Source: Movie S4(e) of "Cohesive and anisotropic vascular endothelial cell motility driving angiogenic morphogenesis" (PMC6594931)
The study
The authors culture pieces of mouse (C57BL/6) thoracic aorta in type I collagen gel with VEGF. Endothelial cells form a sheet around the explant and multicellular branches sprout from it. The authors film and track individual endothelial cells and compare the tracks with a mathematical model.

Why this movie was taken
It belongs to the aortic sheet removal assay. On day 4 or 5 the explant and the endothelial sheet are cut out with a scalpel and replaced with fresh collagen gel, leaving branches with no supply of cells from the sheet. Movies S4(a)-(e) show different parts of isolated branches. Single grey fluorescence channel: SYTO-16, a live nuclear dye that the authors use to label endothelial nuclei selectively; non-endothelial cells are also present in the culture. Confocal microscope, 10x air objective. Images were acquired every 3 or 5 min; the interval between movie frames, the total duration and the scale are not given for this file, and no clock, scale bar or cut line is visible in the frames supplied.

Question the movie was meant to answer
How do individual endothelial cells move within branches cut off from the sheet, and what happens to the branches?

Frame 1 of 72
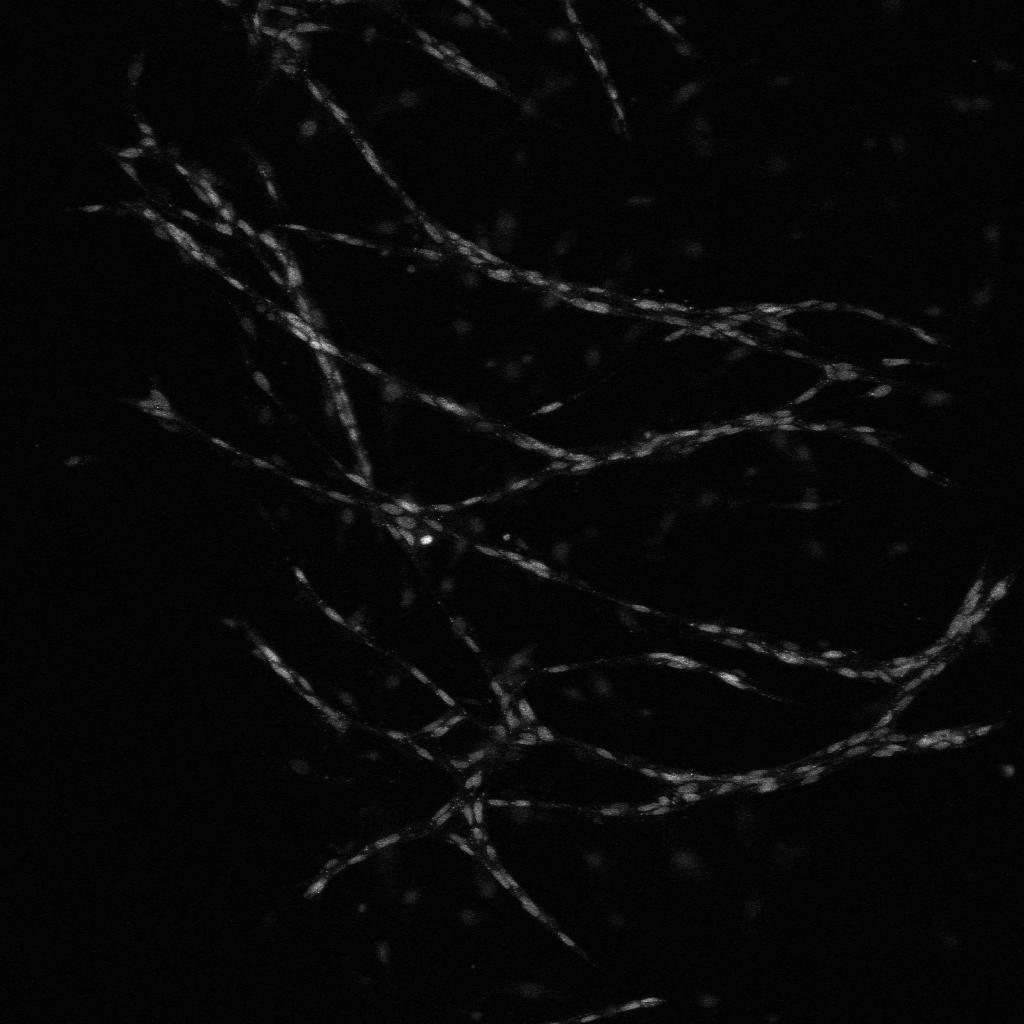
Endothelial cells from mouse aorta have built this branched network in collagen, and they now have to maintain it with the cells they already have, because the explant and its endothelial sheet have been cut away. SYTO-16 marks nuclei, so each elongated body is one cell's nucleus; cytoplasm, junctions and any lumen go unseen. In sprouting vessels generally, VEGF drives migration and proliferation, tip cells pull on and remodel the matrix, and followers stay attached through VE-cadherin junctions, moving both ways and overtaking one another. Normally the sheet feeds cells into the branch base. Removing it asks whether branches advance only when pushed from behind, or whether their cells move on their own and simply redistribute.

At the start the branches are continuous and well populated. Nuclei lie along the branch axis, two or three abreast in thick segments and in single file in thin links and near many free ends, where cells are probably stretched. Several branches meet at cell-rich junctions, although some crossings may only overlap in depth. Dim, scattered nuclei between branches are probably non-endothelial or out of focus. One compact, very bright nucleus beside a junction could be dying or mitotic. A single frame shows neither direction of movement nor which ends were cut.

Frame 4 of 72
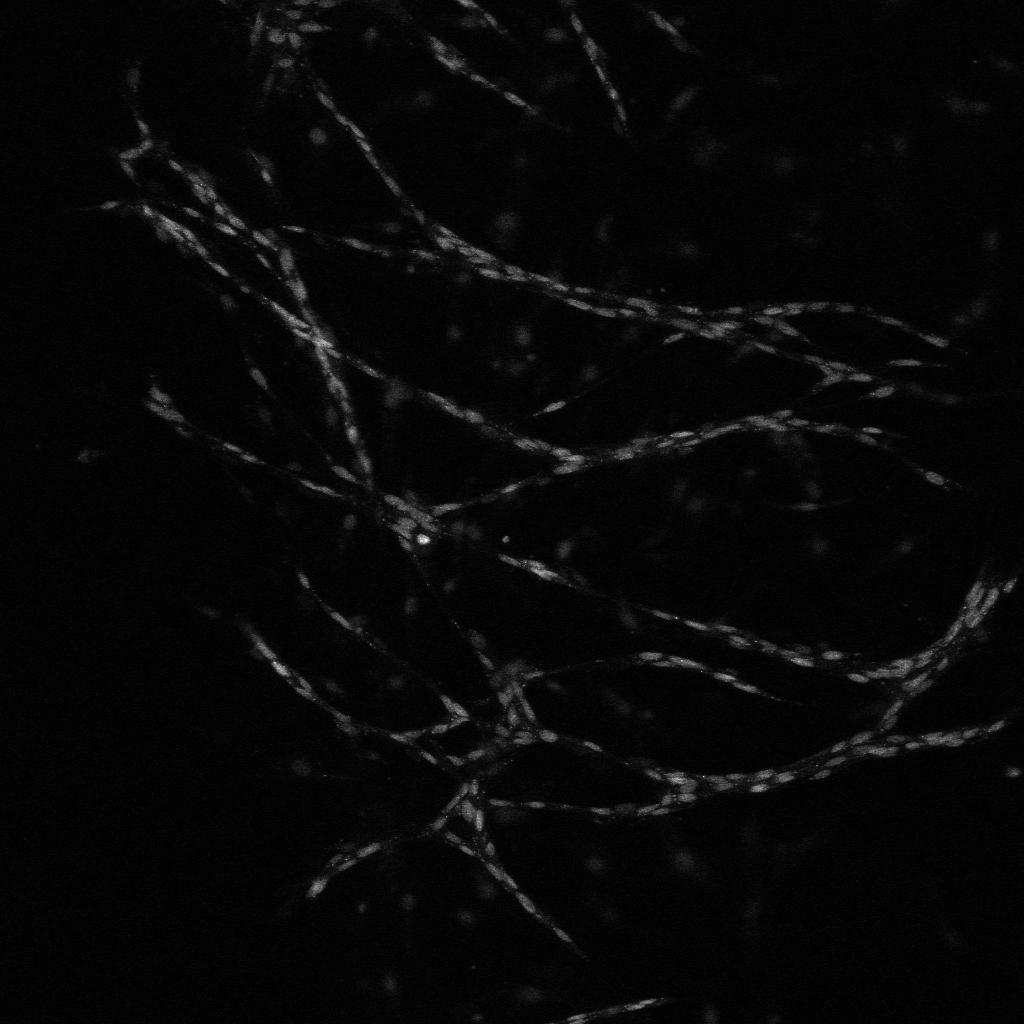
The isolated endothelial cells are still migrating along their branches, so movement does not stop once the sheet's supply is gone. At two free ends of the upper network the leading nuclei have moved slightly further outward, while nearby debris and a lone nucleus have barely shifted, so this is cell movement rather than drift of the gel. Such advance probably reflects VEGF-driven actin protrusion and traction on collagen.

Cells do not move in step, however. Near the central junction, the rearmost nuclei of one branch have moved away from the junction, widening a gap with few nuclei. At some opposite ends the outermost nuclei have shifted inward. Without replacement from behind, forward-moving cells may be thinning their own trailing segments, though a thin cytoplasmic bridge could persist unseen.

The compact bright nucleus has stayed put without separating into daughters, which slightly favours a dying cell over mitosis. The network's overall layout is preserved.

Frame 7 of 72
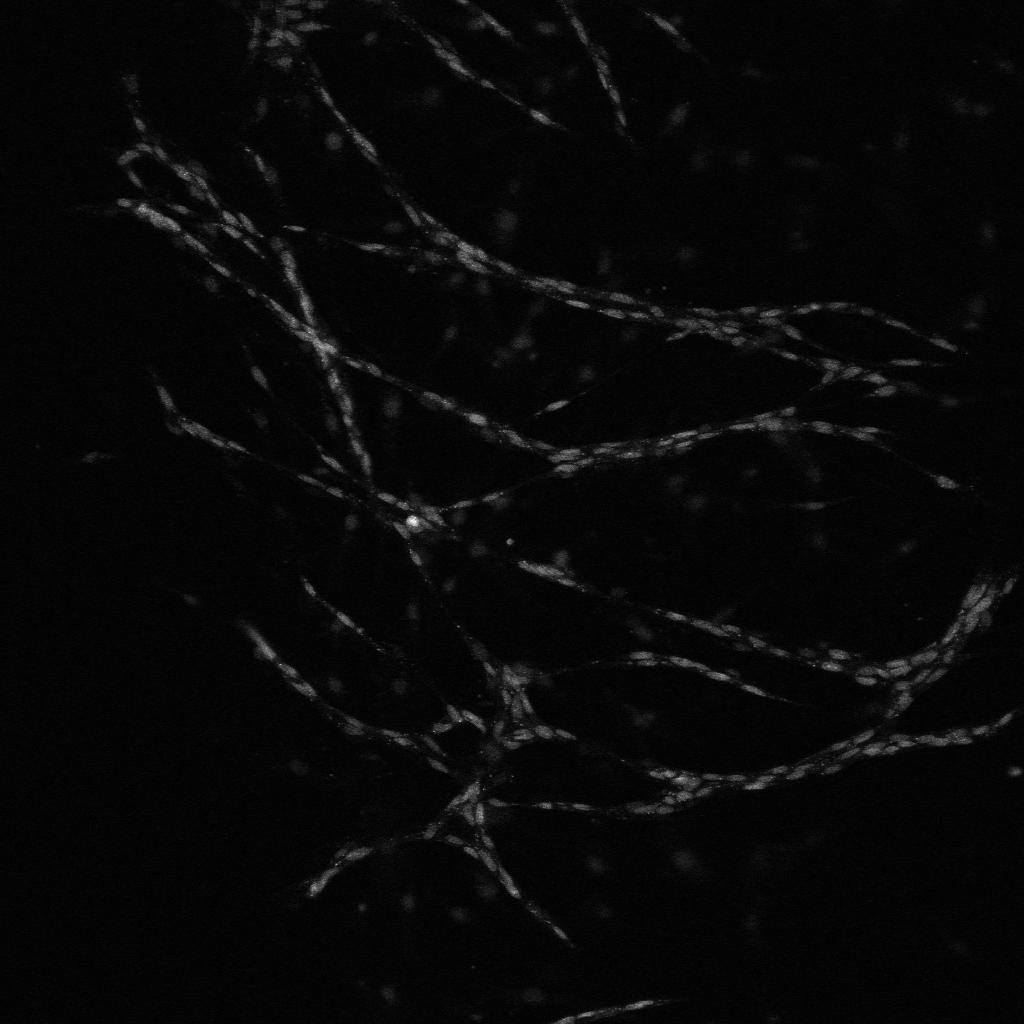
The endothelial cells keep redistributing within the isolated network, and links between cell-rich segments are losing cells. The branch trailing away from the central junction has moved its rearmost nuclei still further off, while leading nuclei at several free ends of the upper network have edged outward. A link leaving the lower junction has also opened a stretch without clear nuclei, so thinning is not confined to one branch. With no sheet behind them, cells that leave are probably not replaced quickly enough.

Traffic is local and goes both ways. A nucleus now lies in the thin strand below the central junction, suggesting a cell has entered it from the junction. At the far left, outermost nuclei have moved inward, perhaps because those cells are retracting or have reversed direction.

The compact bright nucleus has now shifted into the junction, so it is not fixed in place; neighbours may have carried it. No daughters are visible, leaving death likely but unproven.

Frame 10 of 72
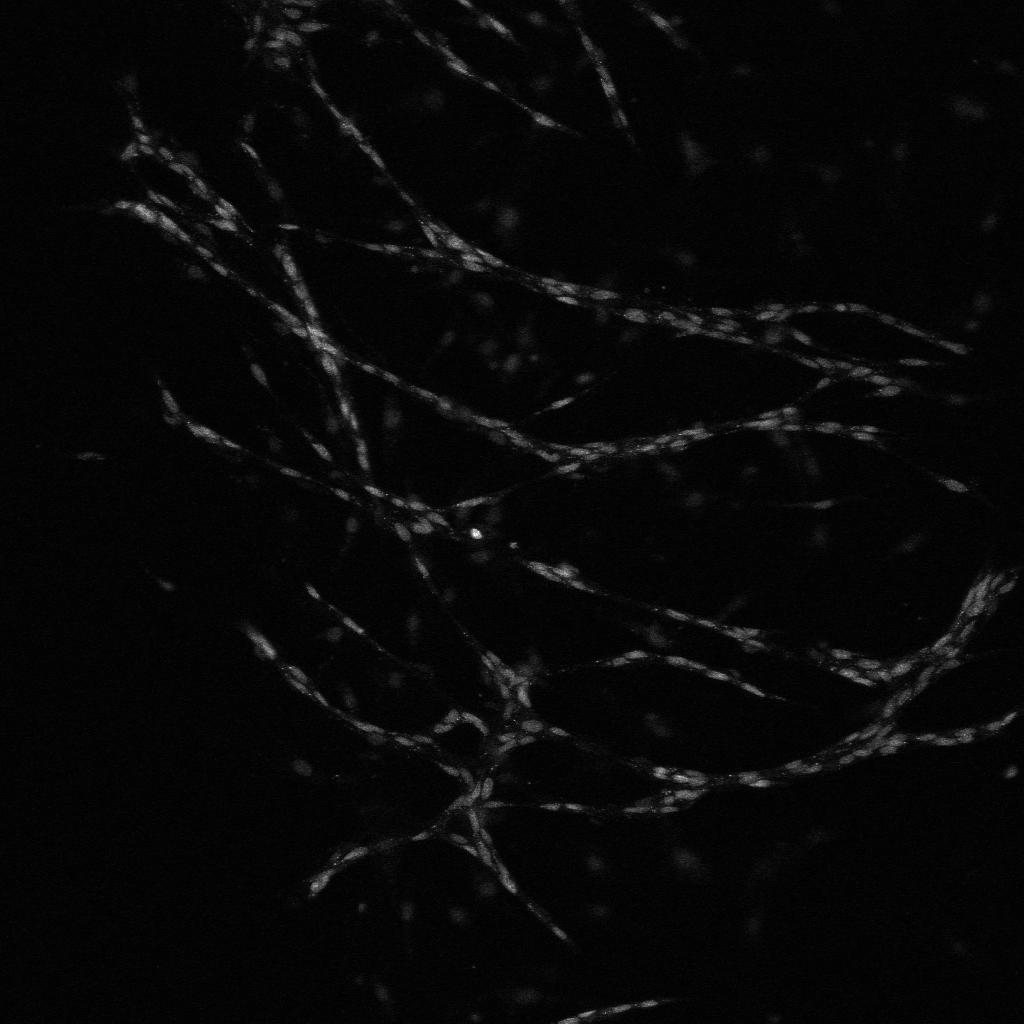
The compact bright nucleus now looks like a motile cell, or cargo inside one, rather than a dying endothelial cell carried by its neighbours, as I suggested earlier. It crosses the central junction and emerges into the depleted gap beyond, travelling much farther than the adjacent endothelial nuclei, which shift only slightly. A macrophage or other leukocyte could move this way, as could a phagocyte carrying condensed chromatin; aortic cultures commonly contain macrophages, but SYTO-16 alone cannot identify it. Still no daughters appear, which further weakens mitosis.

The endothelial cells continue their slower, local redistribution. Leading nuclei at several free ends of the upper network edge outward, and the cell in the strand below the junction advances farther along it. The depleted gap has not visibly refilled with endothelial nuclei, even though the junction beside it remains populated. Having cells nearby is therefore not enough to replace those that left, perhaps because neighbours are adhering or migrating in other directions.

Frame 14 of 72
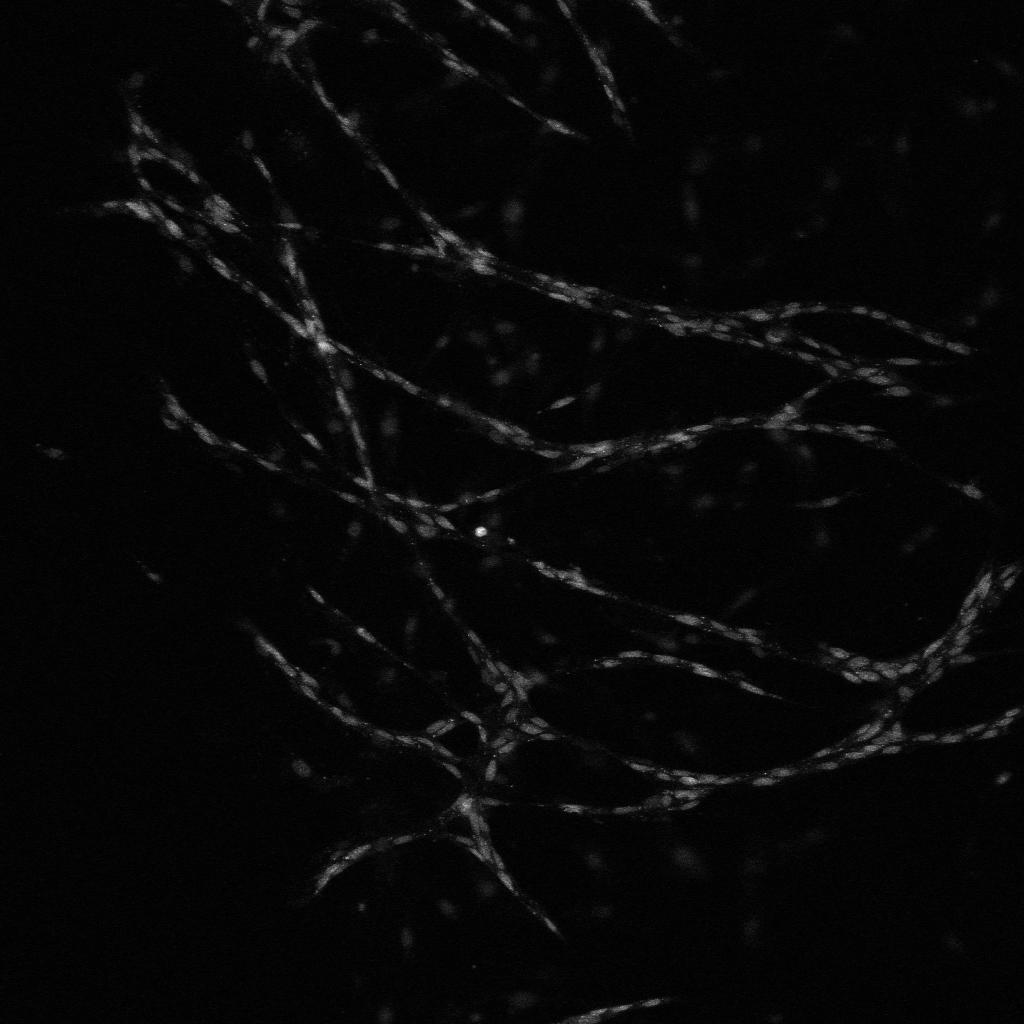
The endothelial cells now supply links from inside the network, in both directions. Along the strand between the central and lower junctions, the cell that entered from above has moved farther down, while a nucleus peels off the top of the lower junction and climbs toward it. Each junction is now feeding the same strand. Below, nuclei from the thick right-hand segment move back toward the lower junction along another sparse link. Thinning can therefore be partly offset by local reversal, without the sheet.

The gap beyond the central junction stops widening: its branch's rearmost nuclei, which had been moving away, now hold their position. Leading nuclei at several upper free ends still advance. Refilling is thus selective, perhaps depending on adhesion or intact matrix tracks.

The compact bright body now only hovers in that gap, weakening my motile-cell reading. An apoptotic body carried there earlier is again plausible.

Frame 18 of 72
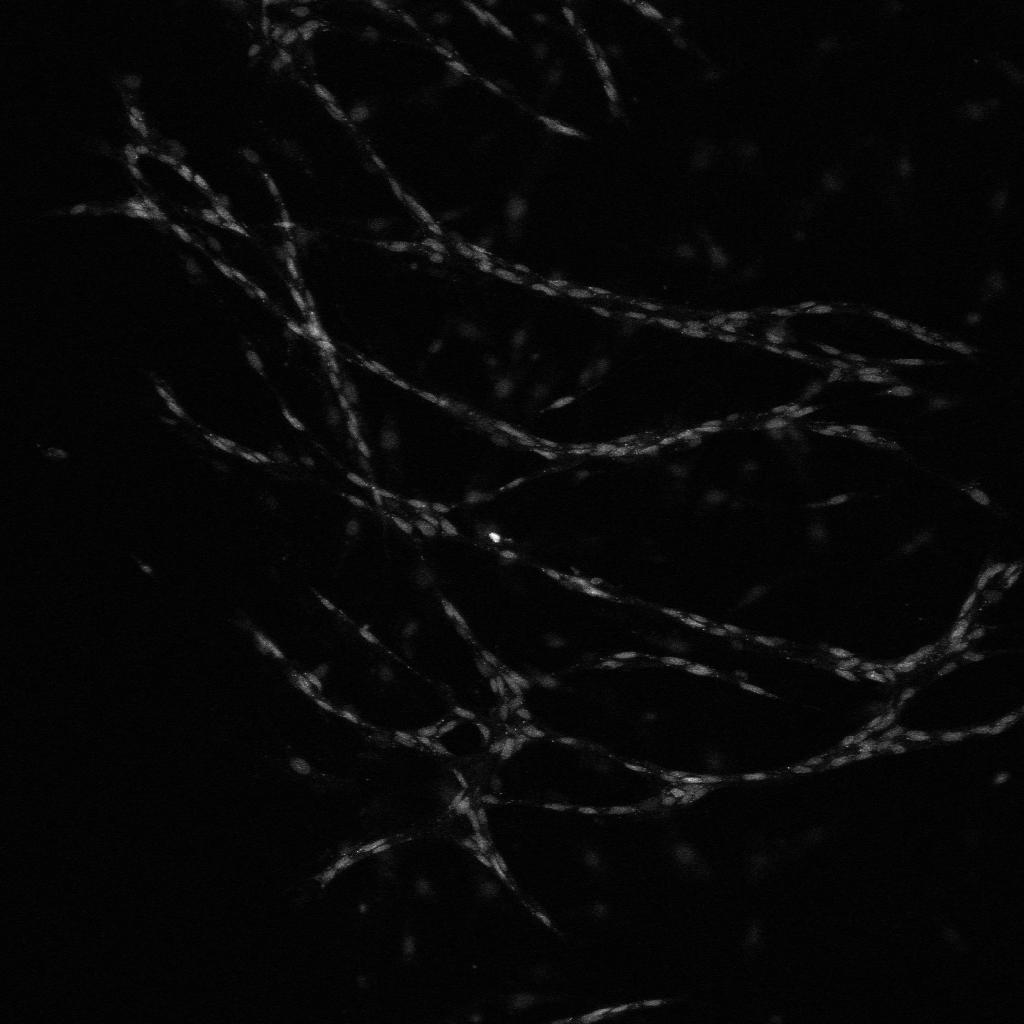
A single endothelial cell turns back to refill the gap beyond the central junction. The rearmost nucleus of the right-hand branch, whose group had been moving away, leaves its neighbours and travels more than a nuclear length back, until it lies beside the compact bright body. The dim nucleus already in the gap stays visible next to it at first, so that is a different, out-of-focus cell. Cells farther along keep moving forward into the sparse stretch before the thick right-hand segment. Neighbours in one branch thus choose opposite directions, which argues against their being pushed or pulled as a train.

In the strand below the junction, the descending and climbing nuclei now meet side by side midway, leaving its upper part sparse. At the far left, a leading nucleus has pushed well beyond its neighbours, reversing the earlier inward shift. Tip cells can therefore resume advancing without sheet supply, probably by pulling on the collagen.

The bright body has become elongated and shifted only slightly, which does not settle whether it is apoptotic debris or a separate cell.

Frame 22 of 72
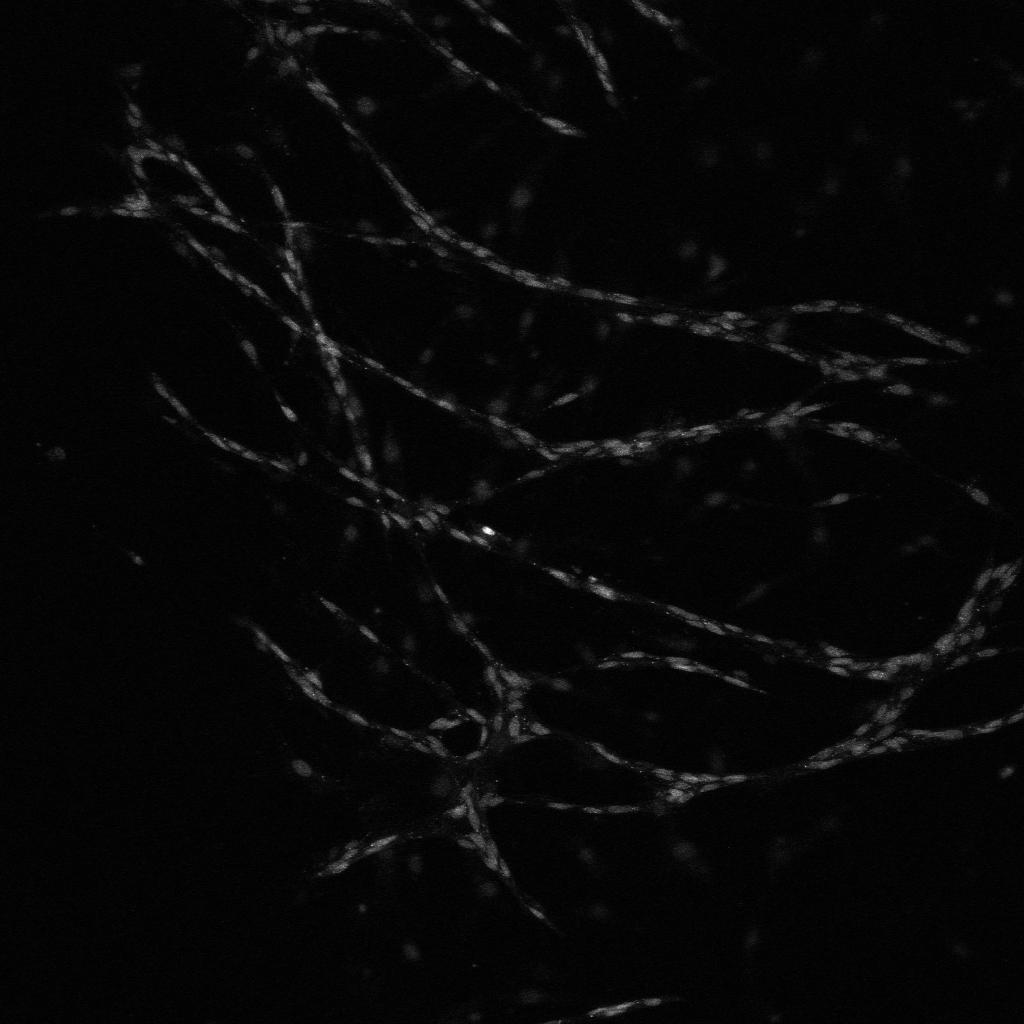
The endothelial cells meet head-on inside the cut-off branches and probably slip past each other, so a link can gain a cell from each end at once. Beyond the central junction, the cell that turned back keeps travelling toward the junction, while the junction's outermost nucleus advances almost as far to meet it; the two now lie end to end. The cells farther along continue slightly the other way, so the sparse stretch has shifted along the branch rather than closed. In the strand below, the climbing and descending nuclei have overlapped and separated again, the climber now uppermost and still heading for the central junction. Each direction keeps its own speed through the meeting, which favours passing over bouncing back. In other sprouts, tracked endothelial cells also move forwards and backwards and mix [PMC4654812].

In the upper network, nuclei spread along the thin link toward its left-hand neighbour. These cells are probably following an existing strand or matrix track, thinning one segment to populate another.

Free ends also differ: the far-left leader still advances, while the lowest tip's nuclei draw inward. The bright body shifts far less than the returning nucleus, so that cell is probably not carrying it.

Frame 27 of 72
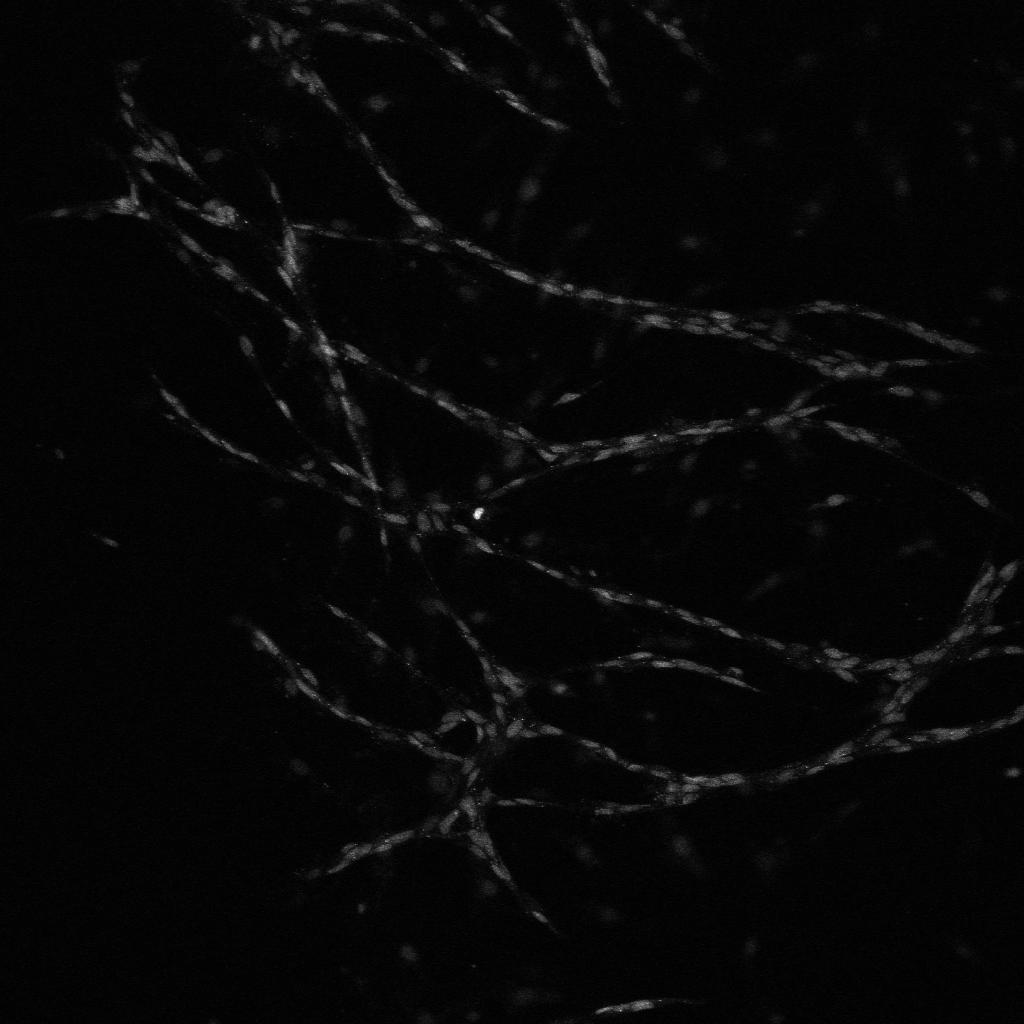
The endothelial cells are now reinforcing some connections while another comes apart, so the isolated network is remodelling. In the upper network, the cells that entered the thin link have moved up to its left-hand neighbour and nuclei now span it. Nuclei from the upper branch also move down the sparse link toward the central junction. Beyond that junction, the two nuclei that met head-on overlap and then separate, one going outward and one inward, probably having passed each other; the climber from the strand below reaches the junction. Meanwhile, a small loop near the far-left tip loses its continuous arm, with nuclei gathering into clumps on either side of a gap. That arm may have broken under contractile tension and recoiled, but a thin bridge could persist.

Just below the central junction, one nucleus pushes past the branch it crosses, trailing along a faint extension, possibly a new side sprout. The far-left leader still advances.

The bright body leaves its branch sideways, becoming two-lobed while the adjacent endothelial nuclei stay on the axis. This suggests extruded apoptotic chromatin, perhaps inside a phagocyte; two lobes alone do not establish division.

